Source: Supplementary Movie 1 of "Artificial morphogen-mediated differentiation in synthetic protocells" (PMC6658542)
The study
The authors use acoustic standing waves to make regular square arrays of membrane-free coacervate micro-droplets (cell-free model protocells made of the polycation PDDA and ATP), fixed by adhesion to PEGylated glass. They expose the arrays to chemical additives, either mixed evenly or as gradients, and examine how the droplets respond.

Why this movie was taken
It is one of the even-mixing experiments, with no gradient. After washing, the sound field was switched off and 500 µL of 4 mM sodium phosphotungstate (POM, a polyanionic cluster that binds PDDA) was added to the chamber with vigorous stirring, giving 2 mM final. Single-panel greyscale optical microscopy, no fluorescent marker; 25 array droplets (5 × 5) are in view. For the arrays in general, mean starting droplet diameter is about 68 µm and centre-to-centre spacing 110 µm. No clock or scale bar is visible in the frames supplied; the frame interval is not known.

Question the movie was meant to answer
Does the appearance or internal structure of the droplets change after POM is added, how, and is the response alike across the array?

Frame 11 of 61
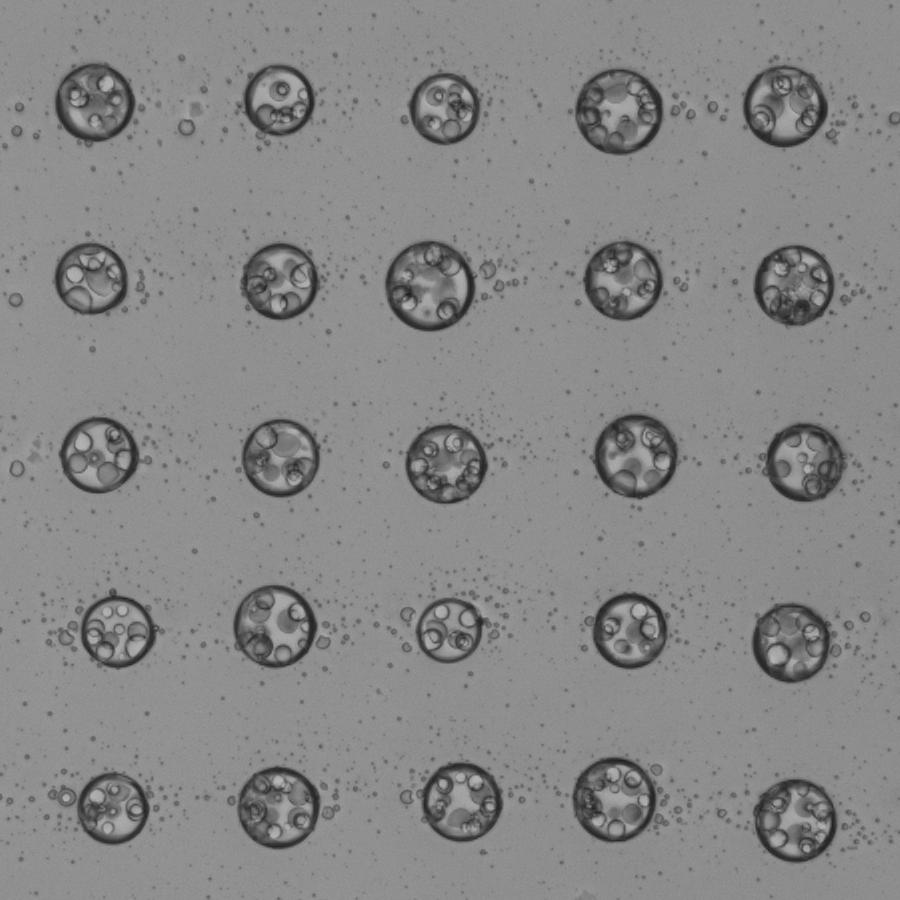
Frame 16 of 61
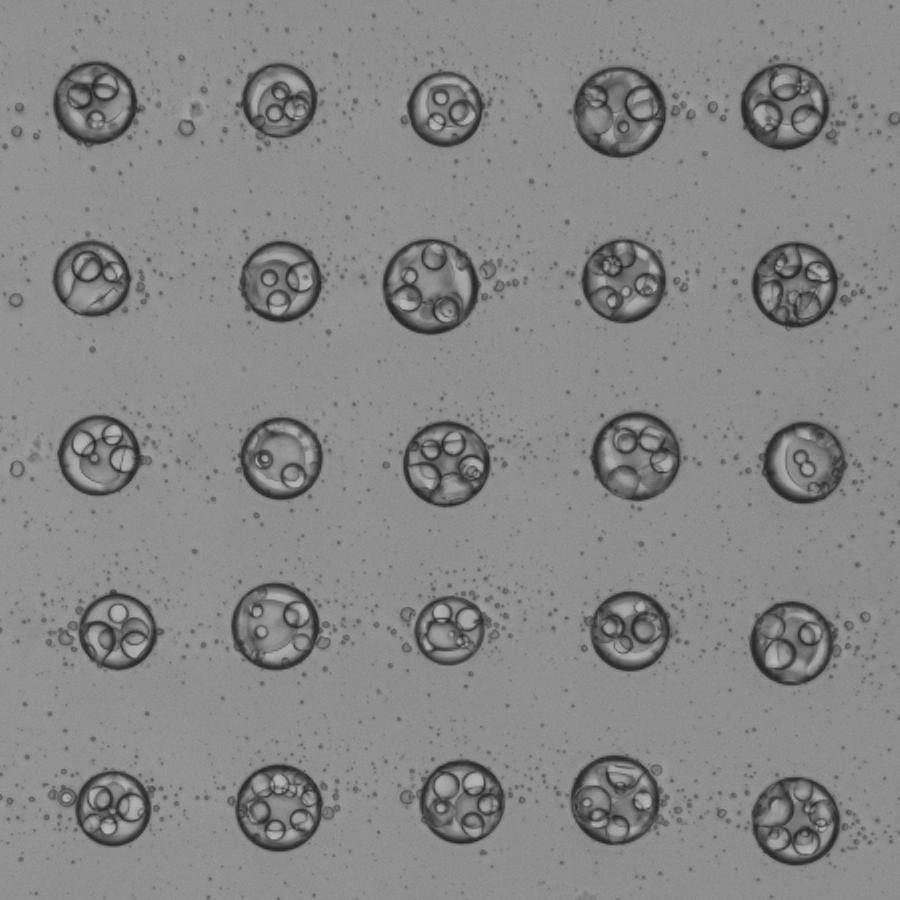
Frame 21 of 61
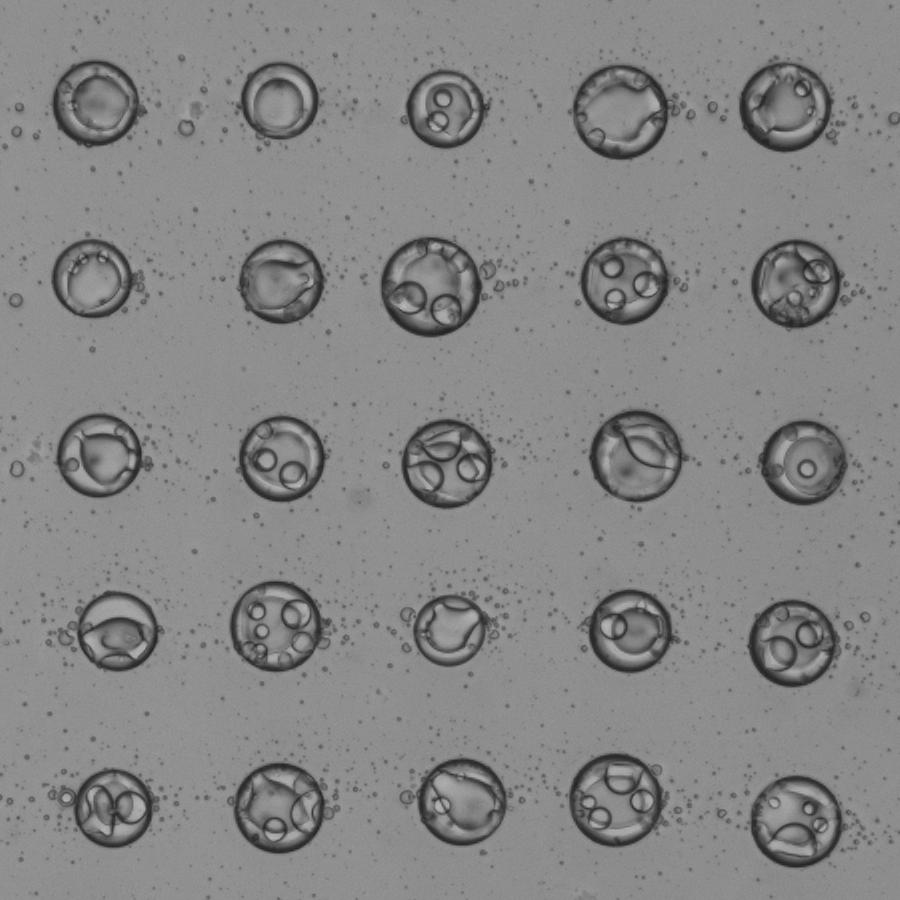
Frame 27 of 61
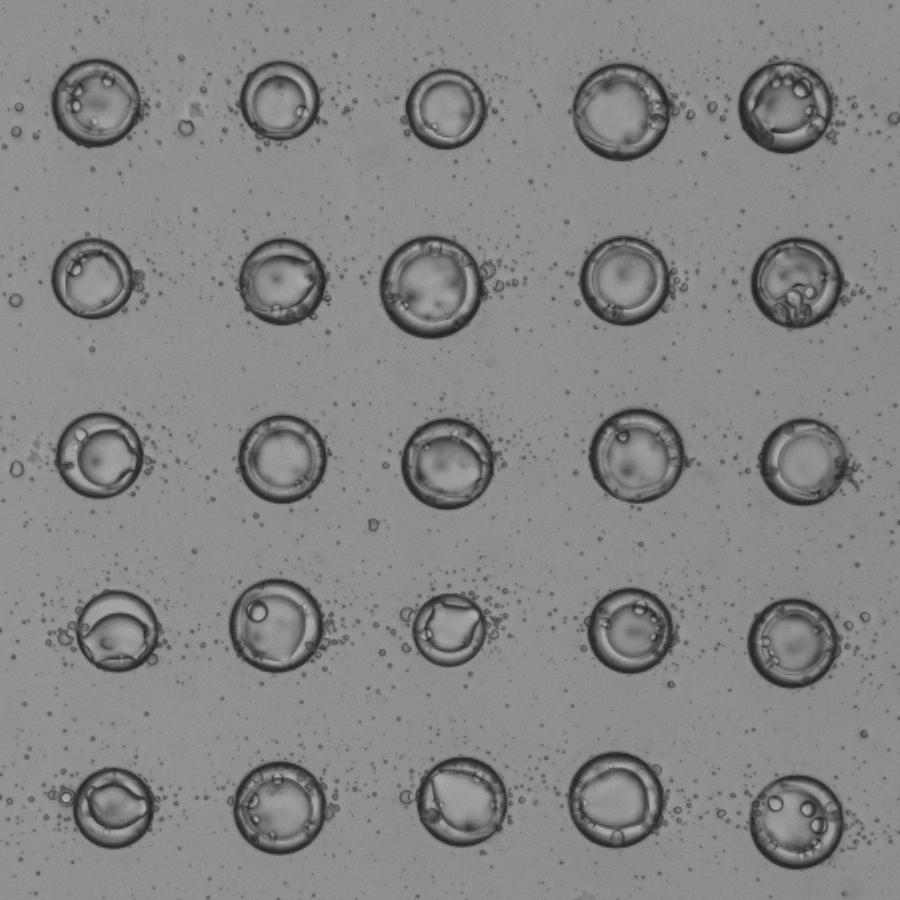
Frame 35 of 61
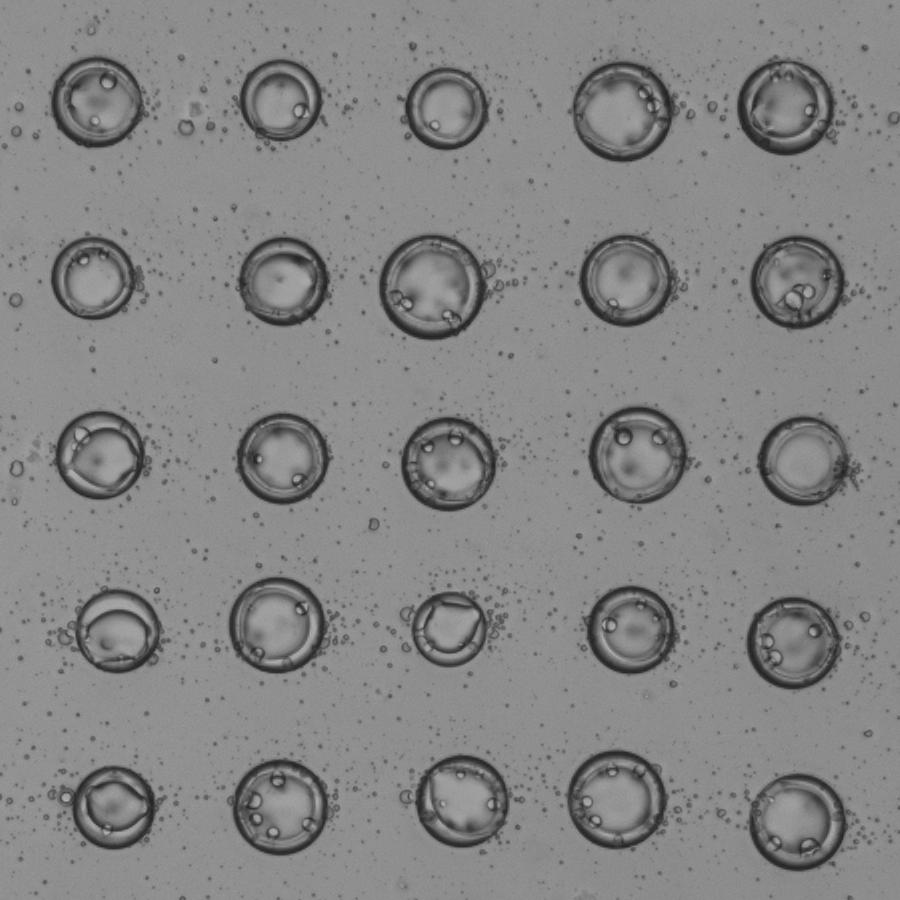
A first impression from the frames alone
Pockets return at the same sites after rupturing. In the fourth droplet of the third row, vacuoles sit at upper left and upper right in frames 11-16. These reorganise through a lens-shaped film at frames 18-21. A pair of pockets then occupies nearly the same two places in frames 30-40, is gone at frames 43-45, and small pockets are back there in frames 51-61. The fourth droplet of the second row has a small pocket low on its inner boundary in frames 30-38. It is absent at frame 40, and a faint spot is near that place in the last frames. Random nucleation around a long boundary would not favour the old sites. Possible causes are a film remnant that reseals and re-inflates osmotically (lipid vesicles are known to show swell-burst cycles), a fixed adhesion defect, or a thicker wedge of coacervate still exchanging ATP for POM. The earlier notes treat the pockets as successive generations and do not mention site memory.

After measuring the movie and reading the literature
Water pockets burst and regrow in place
While artificial droplets turn into hollow vesicles, small water pockets in their walls swell and burst, and roughly half of the sites we could score, though not all, later refill with a new pocket at the same spot.

What could not be tested comes first: no z-stack, label or osmotic manipulation exists, so the cause of the recurrence is inferred. Site memory from the first vacuoles (frames 11-16) was not tested, and several of them did not return.

When polyoxometalate (POM) is stirred into an array of PDDA/ATP coacervate droplets, water vacuoles appear and merge into a central lumen. The first reader saw small wall pockets burst and come back at the same places. In row 3 droplet 4 this is correct: pockets at 229 and 321 degrees burst at frames 42 and 41, and new ones grow at 228 and 320 degrees. The right one is already refilling at 43-45. The row 2 droplet 4 example also holds.

The behaviour extends beyond these two droplets but is not universal. Of 55 tracked bursts, 53 in 20 droplets were usable. Later pocket-likeness was higher at the old site than at rotated sites in 18 of 20 droplets (p=3.6e-5). A second test, for static marks, found a fall after the burst at 52 of 53 sites and then a rise above controls at 37 of 53 sites and in 16 of 20 droplets (p=0.0007). By eye, not blinded, about 24 distinct sites regrow and about 20 do not. Row 5 droplet 4 shows none, and second bursts in three droplets were not followed by a third pocket. Late bursts score lower, perhaps only because less time remains.

In Movie 4 (1 mM) one site collapses at frames 30, 40 and 55, about 50 and 75 s apart, with two pockets growing and merging each time. No common period exists across that droplet, and a left-hand site shows no bursts. Three other movies were viewed but not scored.

The favoured cause is a fixed feature of the shell. The wall usually smooths before a smaller pocket appears nearer the rim, and several recurring pockets are joined to the rim by a neck. Resealing of the torn film is not excluded.

The parts of the source paper and supplement read describe only coalescence. Fig. 1 and Supplementary Figs 4, 5 and 10 are sparse or single-time images. The nearest paper opened, PMC4756681, reports vacuole cycles in field-driven coacervates at randomly located sites. What remains new is recurrence at fixed wall sites, without a field: a new case of a known kind, after four literature searches.

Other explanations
1. Torn film reseals over the old cavity and re-inflates (about 25%). For: cusp at the burst; resealing is known in lipid vesicles. Against: the wall usually smooths before a smaller pocket appears nearer the rim. Not excluded.
2. Adhesion to glass or stuck outside particles fix the sites (about 10%). For: droplets are attached and hemispherical (Supplementary Fig. 4). Against: r2c2 at 104 deg has no evident outside particle; adhesion was not imaged and rim particles were not counted.
3. Pockets leave focus and return (under 5%). Against: one-frame loss with cusp, regrowth from tiny size, neighbours unchanged.
4. Chance re-nucleation (under 1% as sole cause). Against: checks.
5. Static marks or broken tracks. Against: fall after burst at 52 of 53 sites and rise above control in 16 of 20 droplets. A few weak sites may still be marks.

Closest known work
PMC4756681 (opened, passages), nearest: polylysine/DNA coacervate droplets in an electric field show repetitive cycles of vacuole nucleation, growth and expulsion. Same: repeated fill-and-discharge in a coacervate. Differs: membrane-free, field-driven, discharge to the outside, stops when the field is off, and vacuoles are described as starting at randomly located sites. Left as new: recurrence at the same wall sites, without a field, in a POM-membraned vesicle.
PMC4197780 (opened, passages): damped osmotic swell-burst cycles with resealing in giant lipid vesicles; whole vesicle, no site memory in passages read.
PMC6658542 (source, opened in part): reports coalescence to one lumen.
PMC10870063, PMC6941959 (abstract openings only): coacervate-to-vesicle transition; Ru-POM coacervate vesicles; recurrence not checked.

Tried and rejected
First crops misplaced by the label offset, redone. Frame-difference event detection over-counted (1,139 events). A strict ring template missed most pockets (41 tracks); the looser one was checked by eye in strips. Whole-droplet autocorrelation in Movie 4 showed no common period. Angle shuffling between tracked generations was replaced by image scoring at rotated sites, to avoid counting broken tracks as recurrences. Not run: first-to-second generation site memory, blinded scoring, neck and rim-particle counts, scoring of Movies 2, 3 and 6. Cannot be run on these files: z-stacks and labelled PDDA.

